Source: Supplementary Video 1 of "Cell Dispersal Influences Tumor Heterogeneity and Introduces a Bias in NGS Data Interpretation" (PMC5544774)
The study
The authors grow human melanoma cell lines (A375, Mel-Juso, SK-MEL-28 and MeWo) alone or in pairs in culture dishes, track how the cells move, and use sequencing of line-specific mutations and a computer model to study cell mixing.

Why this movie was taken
It is the basic record of cell lines grown alone, used for manual tracking of individual cells. The opening frame is labelled "SK-MEL-28 monoculture". The last frame shows a different, darkened field with no label, so the file probably shows several cell lines one after another; their order, and which line ends the movie, are not known unless labelled in the frames. The two frames seen are greyscale and look like phase contrast, with no fluorescent marker visible. No drug treatment is mentioned. According to the methods, cells were kept at 37 °C and imaged with a 10x objective every 10 min for up to 72 h; the exact length of each clip is not stated. No clock or scale bar is visible in the two frames.

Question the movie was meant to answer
How do cells of each melanoma line move when grown alone, how fast and in which directions?

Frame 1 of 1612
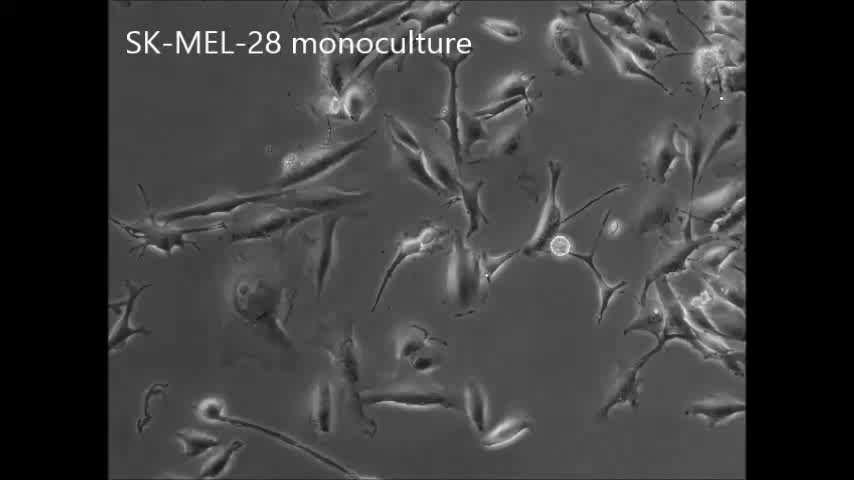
SK-MEL-28 melanoma cells grow here as separate, well-attached cells, each able to crawl over the dish on its own. In mesenchymal cells like these, actin polymerisation pushes out a leading protrusion, integrin adhesions grip the surface, and myosin contraction pulls up the rear. From other work, this line carries BRAF V600E, which keeps MAPK signalling on and favours both division and motility. With no second line and no reported drug, tracking the cells will show their intrinsic speed, persistence and response to neighbours.

The culture is subconfluent, so many cells border open substrate, while others crowd into a group at one side where contacts could limit their paths. Most are spindle-shaped with two opposed ends, and several extend branched, dendrite-like processes, a form that recalls their melanocytic origin. One cell has a compact, rounded body on a very long thin process, possibly a tail that has not yet detached; a still frame cannot say which end leads. A phase-bright, granular sphere beside a branched cell has lost its spread shape or never attached: it could be dividing, but its grainy texture fits a dying cell as well. Direction and speed cannot be judged yet.

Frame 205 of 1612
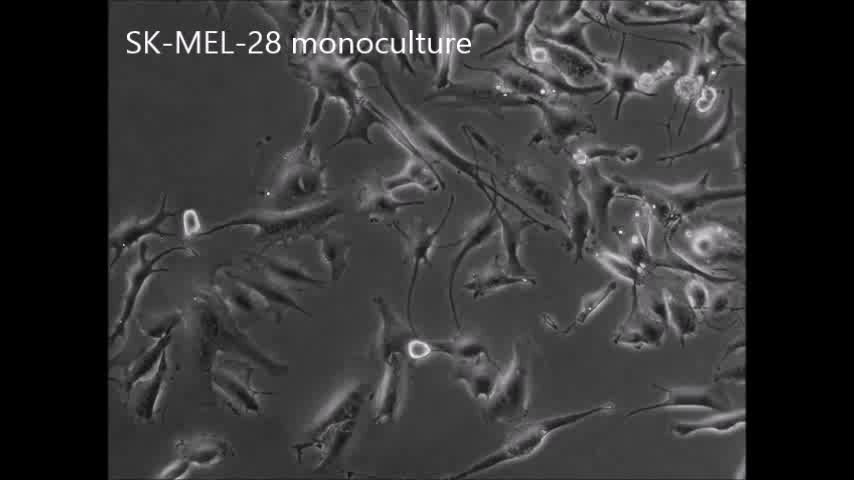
The SK-MEL-28 cells are crawling, reshaping and probably multiplying, so the field becomes more crowded while most cells stay individual. A broad cell at the lower left draws out into a long arched spindle, then broadens again in nearly the same area, so the same cell can switch between a polarised and a spread form without travelling far. Spindle cells have meanwhile gathered around it as a fan. Movement is uneven: a bundle of long, aligned cells near the centre assembles and then holds its place while neighbours move around it. The open area at the upper left stays almost empty, so these cells show no strong collective drive into free space; wandering with frequent turns fits better, though only tracks can show this.

Smooth, bright, rounded cells appear briefly at different sites, consistent with mitotic rounding, in which adhesions weaken and cortical actomyosin stiffens. That probably explains part of the crowding, alongside immigration. The granular sphere from the first note stayed round for about 100 frames, far too long for ordinary mitosis, then vanished, so it was more likely dying or arrested. Grainy bodies and fragments on the crowded side suggest some death too.

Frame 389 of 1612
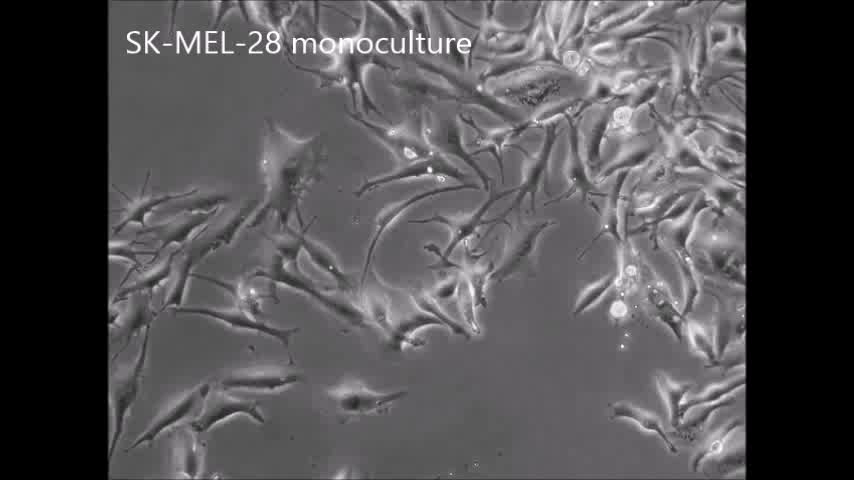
The SK-MEL-28 population is gaining cells by division and losing some by death, while crowding on the right increases until neighbouring bodies and processes overlap. Division has firmer support: at the lower left a small, smooth, rounded cell became a tight doublet, which reattached within about 10 frames as two spindle daughters lying side by side, and other close pairs appeared elsewhere.

The broad cell inside the lower-left fan met a different end. It withdrew its edges over some 30 frames and rounded into one very large, smooth sphere, which then gave way to a cluster of many small round bodies. The cluster drifted toward the upper-left group and became a big granular sphere, which later swept across the field to the crowded side and was gone. A large, possibly polyploid cell could have entered mitosis and divided into several parts, but no spread daughters were seen to come from the cluster, so blebbing, swelling and detachment of a dying cell fit better.

The central bundle that seemed stable first became a curved, parallel array and then largely broke up, leaving one arched cell. Its alignment was therefore temporary, perhaps contact guidance along neighbours rather than lasting adhesion. Another broad, ragged-edged cell, beside the empty upper-left area, barely moved, probably because its large adhesive area and lack of clear polarity limit net crawling. Meanwhile the lower centre cleared further, so free space alone still does not draw these cells in as a front.

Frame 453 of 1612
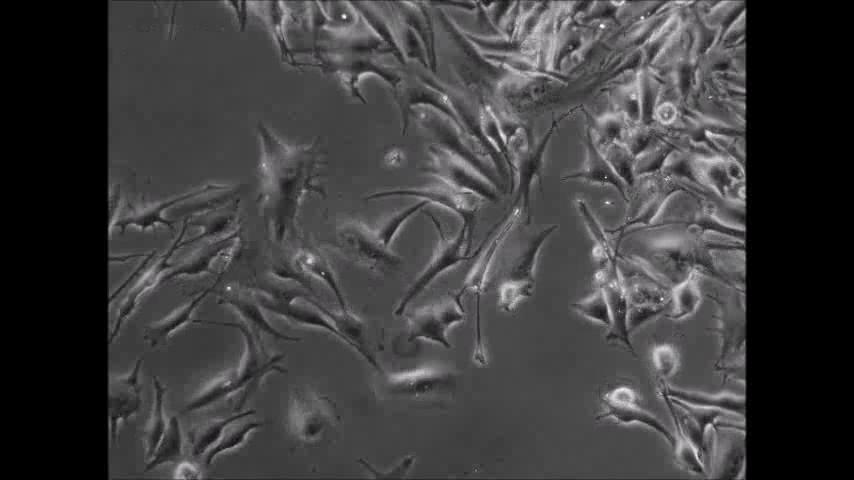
The SK-MEL-28 cells are adding to their number by division as well as crawling. Among the spindle cells at the lower left, two neighbours divided almost together: both were round by frame 427, both were doublets by 433, and each soon reattached as a pair of spindle daughters. These two mothers can be followed back, side by side, to the doublet formed near frame 259, so they are very probably sisters that completed their cell cycle in step, after about 168 frames or 28 h at the stated interval. In a colon cancer line, sisters likewise have strongly correlated cycle times (PMC6299096). A bright round body at the edge of the crowd seems to start moving and to change outline, reaching toward the lower group while staying rounded for longer than its dividing neighbours. If it is one cell throughout, it is alive and crawling with weak attachment, neither in ordinary mitosis nor dead.

Spindle cells of the broken-up central array gathered again, into a fan converging on one point that still holds at the end, so contacts probably form and release repeatedly. Below it, a cell's body drew upward while its far tip stayed almost fixed, stretching a thin process, probably because adhesion there outlasted contraction. One spindle cell moved individually into the open lower centre; the broad cell still barely travels.

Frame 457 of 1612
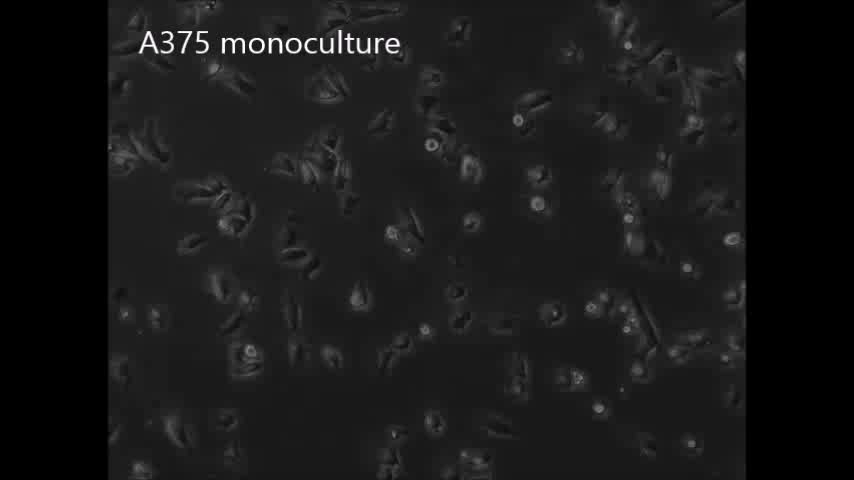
A separate A375 culture now replaces the SK-MEL-28 cells, so the loss of long spindles and crowding is a change of population, not a response. A375 cells live here mostly as short, compact singles, pairs and small loose clusters with substrate between them; few extend the long processes seen in SK-MEL-28. If the magnification is the same, they are also much smaller. From other work, A375 carries BRAF V600E too, so that mutation alone cannot explain the difference; adhesion, Rho/Rac balance or differentiation state probably contribute.

Compact cells with short protrusions may turn more easily and drag fewer adhesions, but their speed cannot be judged yet. Several small, bright round cells sit alone or against spread neighbours. They could be in mitosis, still attaching after seeding, or dying, and only respreading, division or loss will separate these. The small clusters may be sisters from recent divisions or cells that met by crawling.

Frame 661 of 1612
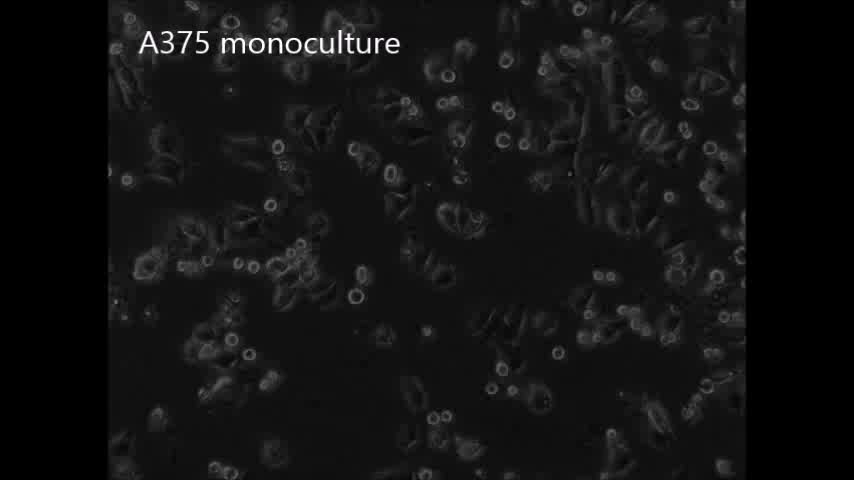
The A375 population is expanding while its cells keep rearranging, so the field fills without becoming a sheet. Rounded cells become much more numerous, and many sit as tight, equal-sized doublets at sites that change from one moment to the next, as expected from frequent division. The rise argues against delayed attachment after seeding, which should leave fewer round cells with time. Not all are in mitosis, however: in the upper middle, one member of a round pair separates from its partner, moves off while still round and stays round for more than 40 frames before partly flattening. Near the end of that long phase a doublet appears at the site. A375 cells can therefore spend hours weakly spread and still live, and probably shift position in that state.

Neighbourhoods turn over continually, but no faster overall than in SK-MEL-28: the pattern of cells loses its resemblance to itself at about the same rate in both cultures, and part of that change is rounding and respreading rather than travel. At the left, cells now form a loose cluster, probably through both division and encounters, and at the upper right some lie as long, parallel cells, so A375 can elongate when crowded. Open patches persist between groups. Two poorly spread cells at the left edge shrank to stationary specks, probably by dying.

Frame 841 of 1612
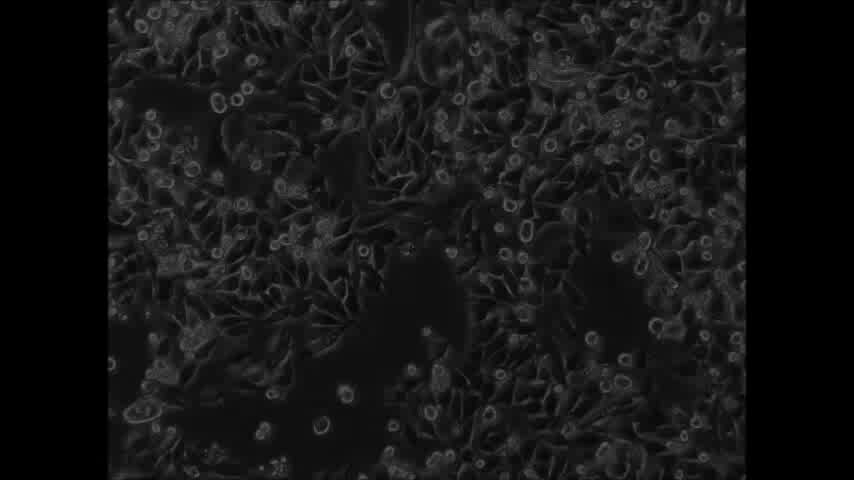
The A375 population keeps multiplying, and its islands have now merged into a nearly continuous, gap-riddled layer, so my statement that it fills the field without becoming a sheet no longer holds. A small patch in the lower half grew into a dense island while the left and upper-right groups spread, and late in the interval they joined across the upper centre. Division probably supplies most of the cells, with local crawling dispersing daughters outward. Smooth round cells and doublets still appear inside packed areas, so contact has not visibly stopped the cycle, in keeping with sustained MAPK signalling in this line.

Crowded cells are now mostly angular or spindle-shaped and align only with near neighbours, suggesting contact guidance without common direction. Remaining gaps narrow from their margins, though single round cells also occupy them. One small round body in the central gap stayed put throughout, so it is probably dead or arrested rather than mitotic.

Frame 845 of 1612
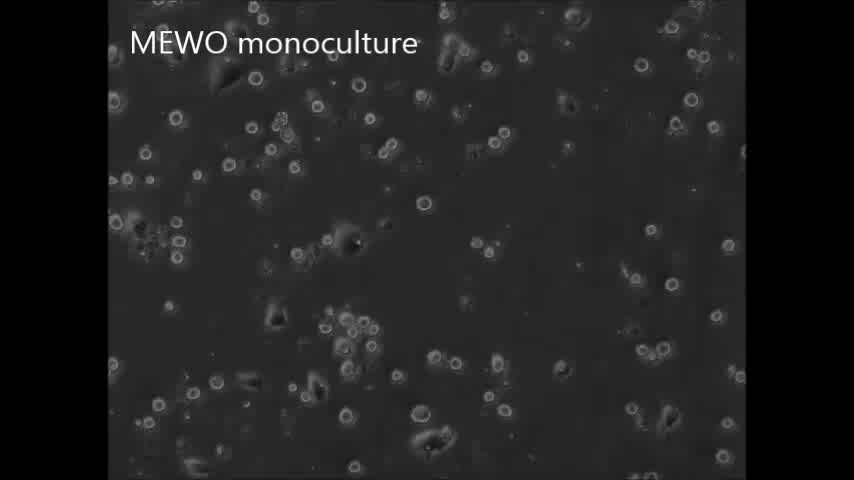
A sparse MeWo culture now replaces the crowded A375 layer, so the drop in density is a change of population, not cell loss. Most MeWo cells here are smooth and round, alone, in pairs or in one grape-like clump, and only a few have spread into broad, flat bodies. So many round cells cannot all be in mitosis. Probably most were seeded recently and have not yet built the integrin adhesions and actin protrusions needed to flatten; weak adhesion or poor viability could look the same. Spreading over the next hours would favour late attachment.

The clump may be cells left together at seeding rather than progeny. Granular bodies and small fragments suggest some cells are dying. From other work, MeWo lacks BRAF V600E and carries an NF1 mutation, which raises RAS signalling by another route, but this does not by itself explain the rounding. Round cells have little traction for crawling, though their speed cannot be judged yet.

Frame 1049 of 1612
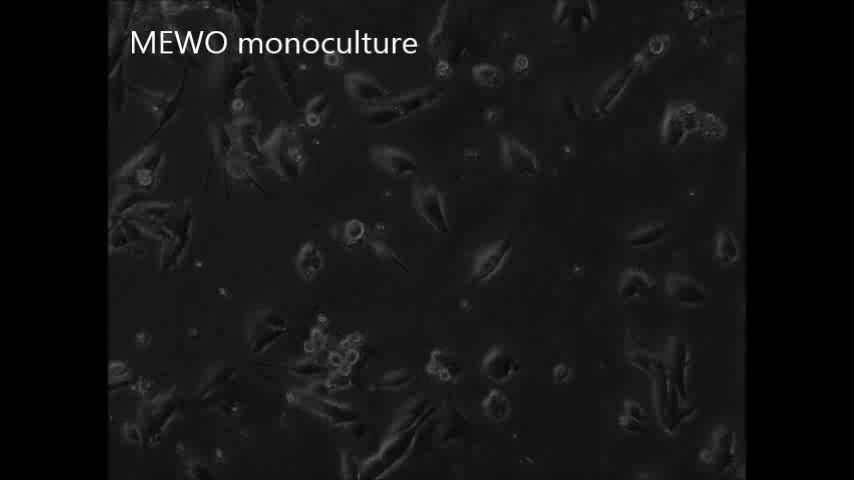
The MeWo cells are attaching and flattening, which supports the recent-seeding explanation and shows that most of the round cells were viable rather than mitotic or dying. Spreading is staggered: some cells broaden early, others follow, and by the end most are spindles or broad cells. Probably integrin adhesions mature while actin protrusion overcomes the tension that kept each cell round. Coverage therefore rises mainly through spreading, but division has also begun: below and right of the centre a partly spread cell rounds up at about frame 919, becomes a doublet by 931, and its two halves stay round for some 25 frames before flattening. Such slow respreading would leave daughters looking like unattached cells for hours.

Polarity does not bring fast crawling here: near the centre, a rounded cell flattens into a spindle and then stays almost in place. At the upper left, long cells converge, branch and later rearrange, so contacts remain changeable. The clump loosens into a fan of spread cells, but from about frame 1006 several of these give way to smooth round cells in pairs and chains; after the division seen nearby, mitosis is a likely cause for some, though detaching cells or cells lying on others could look the same. A small round cell to its right never spreads or moves, suggesting death or arrest.

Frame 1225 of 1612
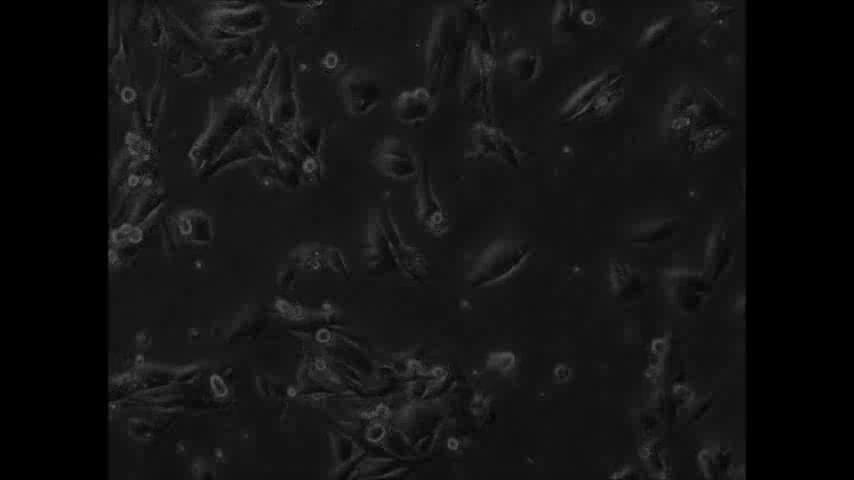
The MeWo cells have moved from attachment to rearrangement and growth, with groups expanding while most isolated cells hold their places. The lower clump opens into a broad patch of overlapping, spread cells, so most of its members were viable. Large, smooth round cells appear in and around it, sometimes as close pairs, consistent with mitosis. Above the centre, a round cell on the end of a spindle becomes a doublet within about 6–12 frames and then flattens, and a neighbour forms a similar pair at nearly the same time, so division now adds to coverage alongside spreading. Not every rounding is so clear: closer to the patch a broad cell rounds beside a neighbour and a round body remains there for about 60 frames, too long for one ordinary mitosis, before several thin spindles occupy the site. Delayed division, repeated rounding or overlap of two cells could explain it.

At the upper left, cells draw out into a triangular network with concave free edges, as expected when actomyosin tension pulls between a few firm adhesion sites. By contrast, the central spindle broadens but barely travels, and open substrate to its right stays mostly empty, so strong attachment may favour spreading over displacement. Small round cells persist on crowded groups; some may be weakly attached or dying. The isolated round cell right of the patch still never spreads, strengthening the case for death or arrest.

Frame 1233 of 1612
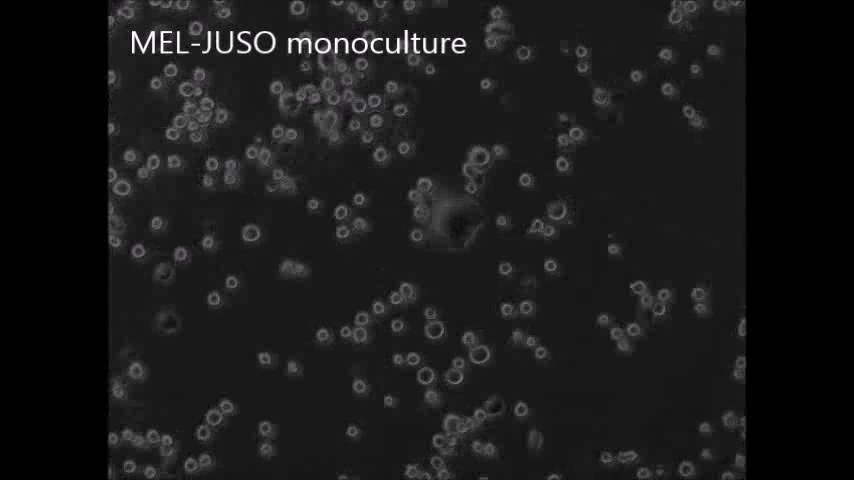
A separate, densely seeded MEL-JUSO culture now replaces MeWo, so the change from spread networks to small round cells is a change of population. Nearly all these cells are still round, most likely because they were just seeded and their adhesions are too immature to flatten them. From other work, this line has wild-type BRAF and mutant NRAS, another route to MAPK signalling.

Although round, many cells already change position: a compact ring of cells at the left loosens, while scattered cells at the right gather into a small group. Neighbours move in different directions while a larger round cell at the left stays put, which argues against uniform drift. Weak crawling through small protrusions is possible, but fluid could also shift loosely attached cells, so my remark that round cells have little traction does not mean they cannot be displaced.

One very broad, flat cell near the centre is firmly attached and holds its place as small cells collect on its left; it may be a polyploid giant. The larger round cells could be mitotic or simply bigger.

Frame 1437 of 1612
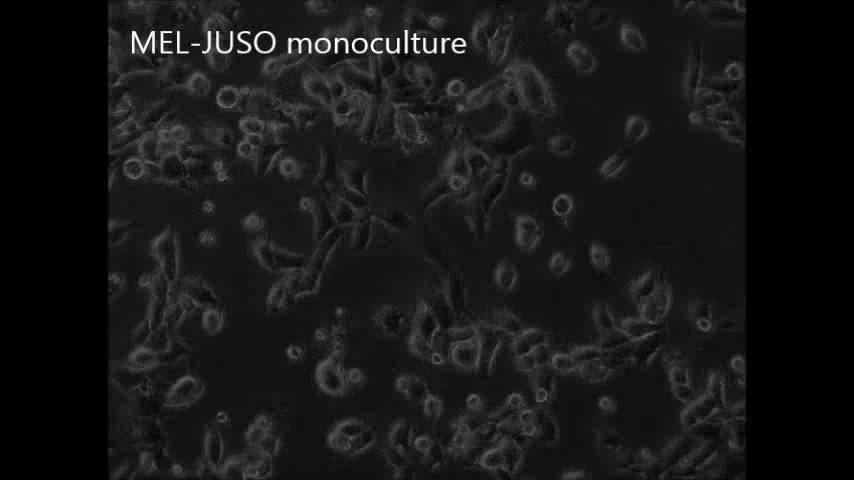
The MEL-JUSO cells attach, flatten and gather into elongated chains and clusters, which supports recent seeding as the main reason for their earlier roundness. Spreading is gradual and staggered: small spheres first broaden into ovals, then spindles become common, probably as adhesions mature and actin protrusion overcomes cortical tension. Coverage rises largely through this flattening.

Grouping develops alongside spreading. Cells in the lower centre collect into a compact cluster and elongate, and by the end groups are joined by curved strands around open substrate. Crawling cells probably stay in contact after meeting, though daughters remaining together could contribute. Late, close pairs of round cells appear on the left-hand groups, consistent with mitosis.

The broad central cell now leaves its place, shifting upward and changing shape, and another broad cell crosses from the right edge toward the top, so a large adhesive area does not prevent travel here. Two large round cells behave differently: one right of centre stays round and fixed throughout, and one on the upper-left group stays round from about frame 1291 onward while neighbours spread and rearrange around it. Both last too long for normal mitosis, suggesting arrest, death or weak adhesion.

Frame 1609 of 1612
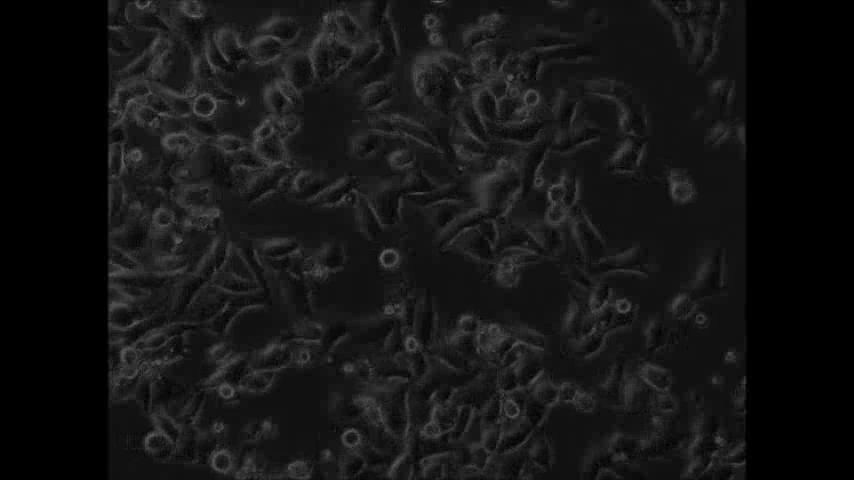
The MEL-JUSO population keeps spreading, dispersing and probably dividing, and it now forms a gap-riddled network of spindle cells. The title has gone, but the persistent arched chain at the upper right and the long-rounded cell right of centre show the same culture. The branched chain left of centre breaks up early, while crowded groups at the left and lower centre expand. Late on, long cells draw into a triangular mesh at the left, and cells leave a patch at the upper left. Contacts are therefore temporary, and individual crawling with frequent turns fits better than an advancing front. The open substrate on the right narrows as the arch extends into it but is not filled.

A spindle near the centre rounds within about 3 frames into a smooth, isolated sphere just before the end, which fits entry into mitosis; division probably adds to the coverage along with flattening. The long-rounded cell right of centre still never flattens. A spread neighbour rounds up against it at about frame 1534 and has flattened again by about 1576, consistent with a division or a brief detachment, so the local surface still supports spreading and the failure probably lies in the persistent cell itself. The large sphere at the upper left also remains round almost in place, so arrest, death or weak adhesion fits both better than mitosis.

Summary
Melanoma cells of all four lines attach through adhesions, change shape, crawl individually and divide or probably divide, but the balance differs. SK-MEL-28 cells (frames 1–453) are already spread at the start. They form and release temporary fans and bundles, and round cells become doublets and then spindle pairs. Two probable sisters born near frame 259 divided together near 427, a cycle of about 28 h at the stated interval. One broad cell rounded, broke into small bodies and drifted away (232–370), probably dying. A375 cells (457–841) are compact. Their scattered groups expand and merge into a gapped layer by 841, with many round cells and doublets; some stay round for hours. MeWo cells (845–1225) begin mostly round, flatten over about 200 frames, start dividing by about 919–931 and then rearrange, while isolated cells stay nearly in place. MEL-JUSO cells (about 1233–1609) also begin round, then flatten, meet and build a changing network.

Actin protrusion, integrin grip and myosin contraction probably drive these changes, though no marker shows them. Changes between cultures are not responses. With the stated 10 min interval and no skipped frames, each clip would last roughly 2.6–3.2 days; this file has no clock, but the paper's co-culture movie is labelled at about 10 min per frame.

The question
Partly answered. Cells of every line rearrange mainly as individuals, with no shared direction or advancing front visible. SK-MEL-28 cells regroup while the upper-left substrate stays mostly open (1–453). A375 cells rearrange locally (457–841). Isolated MeWo cells barely travel once spread (1049–1225). MEL-JUSO cells move, join and separate (1233–1609), although fluid may have shifted them while round. MeWo changes least: over 24 frames its cell pattern keeps a correlation of about 0.5 with itself, against about 0.2 in SK-MEL-28, A375 and spread MEL-JUSO. Those three cannot be ranked, because this measure mixes crawling with rounding, respreading and division, cell size differs, and magnification is not stated on the frames. Without a scale bar or validated tracks the movie gives neither speeds nor persistence. Tracking each cell through every frame is needed.

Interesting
1. SK-MEL-28 cells leave open substrate largely unused while crowding nearby (1–453). This could reflect attraction to neighbours, slow dispersal or a less adhesive patch. The pattern is clear, its cause is not. Compare tracks with a random-walk model, and reseed on uniformly coated dishes with mapped adhesion.

2. Some round cells last too long for ordinary mitosis, including MEL-JUSO cells right of centre (1233–1609) and at the upper left (from about 1291), and an isolated MeWo cell (845–1225). They may be arrested, dying or unattached. Long rounding is not always terminal: one A375 cell stayed round for over 40 frames (520–562) and then partly flattened. I am fairly sure of the persistence, not the state. Image a histone reporter with a caspase and viability dye.

3. Broad cells behave differently: in SK-MEL-28 one barely moves (205–453) and another switches shape, rounds and fragments (1–370), whereas broad MEL-JUSO cells travel and reshape (1233–1437). Adhesion turnover, rather than spread area, may set their mobility, and failed division of polyploid cells may explain the death. Confidence is low, with so few cells. Measure ploidy with a DNA dye, and track paxillin turnover alongside speed and fate in many broad cells.

